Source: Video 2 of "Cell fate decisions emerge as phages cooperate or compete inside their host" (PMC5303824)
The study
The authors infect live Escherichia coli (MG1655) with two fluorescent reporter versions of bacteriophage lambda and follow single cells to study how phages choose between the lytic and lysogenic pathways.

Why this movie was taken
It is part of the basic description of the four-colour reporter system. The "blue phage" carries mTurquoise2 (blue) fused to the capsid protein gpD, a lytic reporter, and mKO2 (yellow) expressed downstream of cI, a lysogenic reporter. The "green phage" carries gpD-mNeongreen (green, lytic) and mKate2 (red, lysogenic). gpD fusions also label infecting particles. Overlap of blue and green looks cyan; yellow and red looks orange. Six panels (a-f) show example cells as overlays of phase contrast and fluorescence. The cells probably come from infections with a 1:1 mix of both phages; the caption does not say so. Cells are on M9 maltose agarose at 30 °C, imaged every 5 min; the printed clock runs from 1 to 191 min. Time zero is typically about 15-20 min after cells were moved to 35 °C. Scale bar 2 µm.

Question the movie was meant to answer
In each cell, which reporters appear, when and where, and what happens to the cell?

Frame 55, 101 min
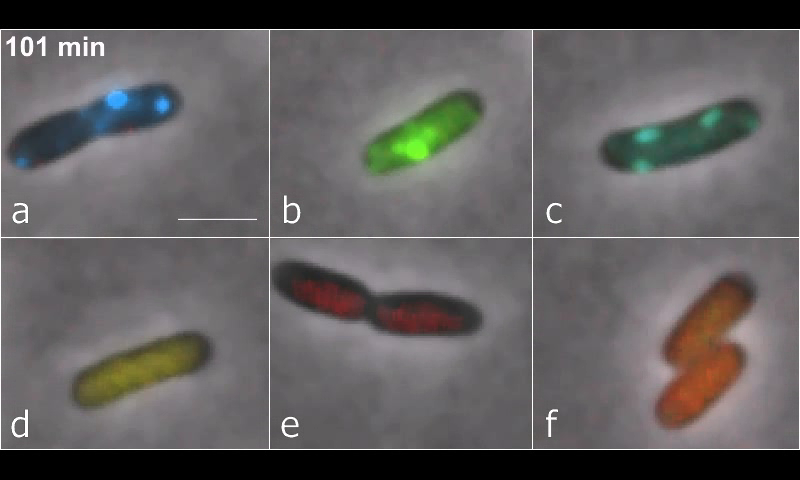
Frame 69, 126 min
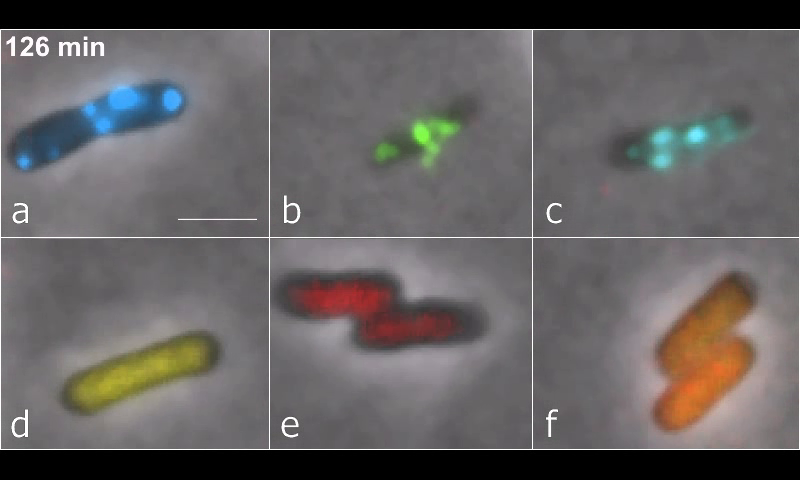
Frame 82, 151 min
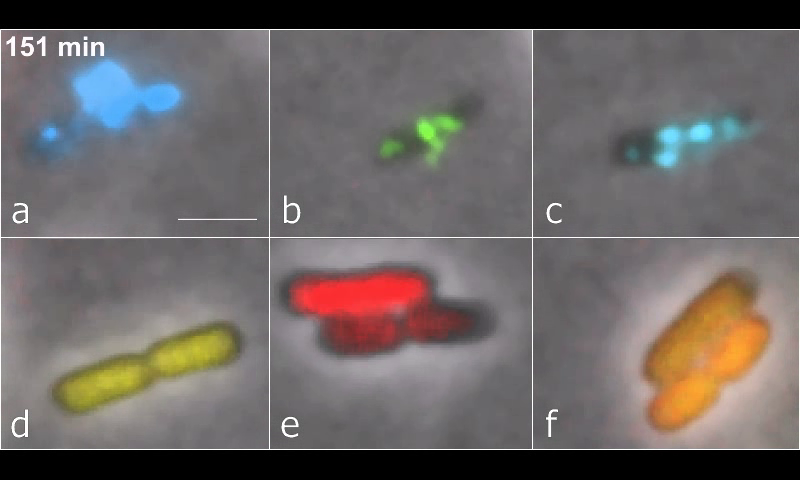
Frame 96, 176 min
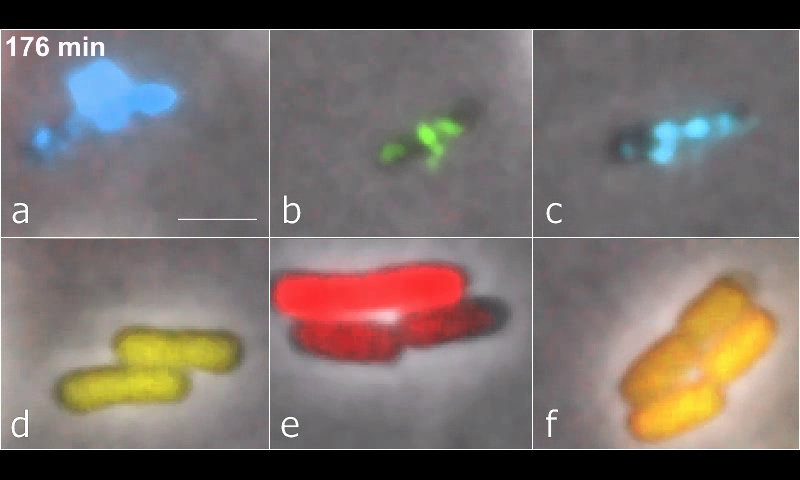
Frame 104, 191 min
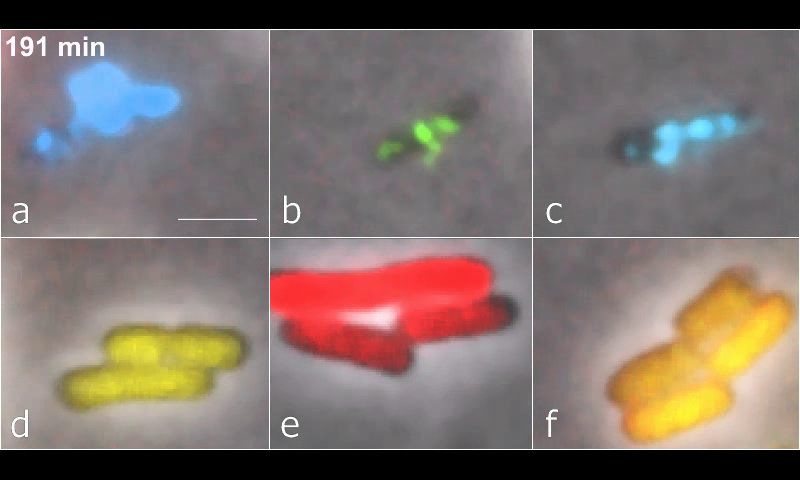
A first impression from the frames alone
Green-phage mKate2 diverges steeply between sisters well after both had inherited it. Seen: both halves carry similar mKate2 before division (76-101 min). One sister is somewhat brighter by 111-121 min, then climbs to the display ceiling between about 126 and 151 min. The other sister and its daughters stay far dimmer, but still rise rather than dilute. The change is late and confined to one sister, so unequal sharing of mature protein at the septum does not fit well. Inference: the sisters inherited different numbers or states of green-phage genome, for example several transcribing copies or a replicating unintegrated copy against one integrated copy. A late pulse of cI-linked transcription is another possibility. The 126 min image is defocused, which sharpens the apparent jump, and saturation hides the true ratio.

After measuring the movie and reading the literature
One infected cell's daughters differ in dormancy reporter
In one filmed virus-infected bacterium, one daughter made the viral dormancy reporter about twice as fast as its sister and did not divide again before the film ended, although both grew equally fast; the cause was not tested.

The cause could not be tested: phage DNA is not labelled, and the full behaviour occurs in 1 of 6 sister pairs compared.

When lambda enters the dormant pathway it makes the repressor CI, and in this strain red mKate2 is made with it. Panel e follows one infected cell. Fig. 1e of the paper shows the same cell with a single green phage at its right pole.

Until about 101 min the two halves made red protein at the same rate (1.97 and 1.98 units per minute). Around septation they parted: the total-red ratio went from 1.05 at 101 min to 1.83 at 106 min and stayed near two. Between 121 and 151 min, mostly before clipping, the left sister gained 19.6 units per minute against 7.9 for the right sister's lineage; allowing for signal hidden below the display floor leaves 2.1- to 2.5-fold. The early step is less secure: a large hidden floor shrinks it to 1.2-1.35, and part of it is an apparent fall in the dim sister. The first reader was right that the sisters diverge and the dim one still produces, but placed the onset too late, and both sisters accelerate. The jump at 126-136 min is partly refocusing.

One thing was missed. The bright sister does not divide before the movie ends, while the dim one divides by about 151 min. Yet the bright cell's area equals that of its sister's two daughters together within about 11%. Growth is equal; reporter output and division differ.

This pairing is not a rule. Panel d sisters match. Panel f sisters differ about 1.3-fold, and there the brighter divides first. A red family in Movie 1 differs about 1.3-fold and converges; Movie 5a differs mildly.

The best reading, inferred only, is that the sisters inherited different amounts or states of active phage genome. Lambda's Kil protein blocks division and may be made while lysogeny is being set up, so extra, not yet silenced copies could explain both features. With one visible phage they would have to come from replication. The phage lay at the pole that became dim, which argues against simple retention at the entry site. A host-driven filament, an unseen second phage or a transcriptional burst remain possible.

The paper displays this cell as its 'pure red lysogenic' example without comment on the sisters in the passages read. The closest published case is phage P22, where one daughter inherits the episome and the other none. What is left as new is one lambda family in which both sisters keep producing at different rates. Labelled phage DNA with raw red images of many sister pairs would decide it.

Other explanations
1. Host or cell-cycle difference: the bright sister is filamenting for a host reason and this raises reporter output (about 22%). For: about 1% of uninfected cells filament, per the authors' reply. Against: the expression split appears before the sister's next division; equal area growth; panel f reversed.
2. A late or unseen second green phage in the bright sister (about 16%). For: 'dark' infections with no visible phage and fluctuating DNA arrival times. Against: no particle at T in Fig. 1e; split coincides with septation.
3. Transcription bursts or different CII/CI state at equal copy number (about 11%). Not separable here.
4. Unequal sharing of reporter mRNA or immature mKate2 (about 4%): could contribute early, but is unlikely to sustain a slope difference to 151 min (inference).
5. Display or focus artefact for the whole effect (about 2%). Both sisters share each image and the late slope ratio stays 2.1-2.5 under floor correction; but floor, focus and clipping do distort onset and size.

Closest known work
Nearest: PMC4697819 (opened): P22 in Salmonella; before integration a polar episome goes to one daughter, which becomes the lysogen, the other being phage-free but transiently immune. Same kind: unequal genome inheritance at the first divisions after infection, shown there with labelled DNA. What is left as new here: in lambda, one family in which BOTH sisters keep making the cI-linked reporter, at about two-fold different rates, with a missed division in the brighter; the DNA inheritance itself is not shown.
PMC3573128 (abstract only): P22 carrier state.
PMC7393140 (opened by keyword): lambda DNA kept in compartments, Kil blocks division during infection; no sister comparison in the passages read.
PMC3961180 (opened by keyword): Kil blocks cytokinesis; no sister comparison in the passages read.
PMC5300877 (opened by keyword): phage DNA and attB tracking in lysogenic cells; no sister reporter comparison in the passages read.
PMC5303824 (source, opened): shows the cell, does not discuss it.
Two final literature searches were refused at the call limit.

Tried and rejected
Late onset at 126 min, in one sister only: rejected. Dilution or faster growth: rejected, areas match within about 11%. Focus or clipping as the whole cause: rejected, though they shape the 126-136 min jump and hide the late ratio. 'Non-dividers are always brighter': rejected, panel f shows the reverse. Simple retention at the adsorption pole: contradicted by Fig. 1e. The split between the dim sister's own halves in a check was unreliable before they divided, so only their sum was used there.

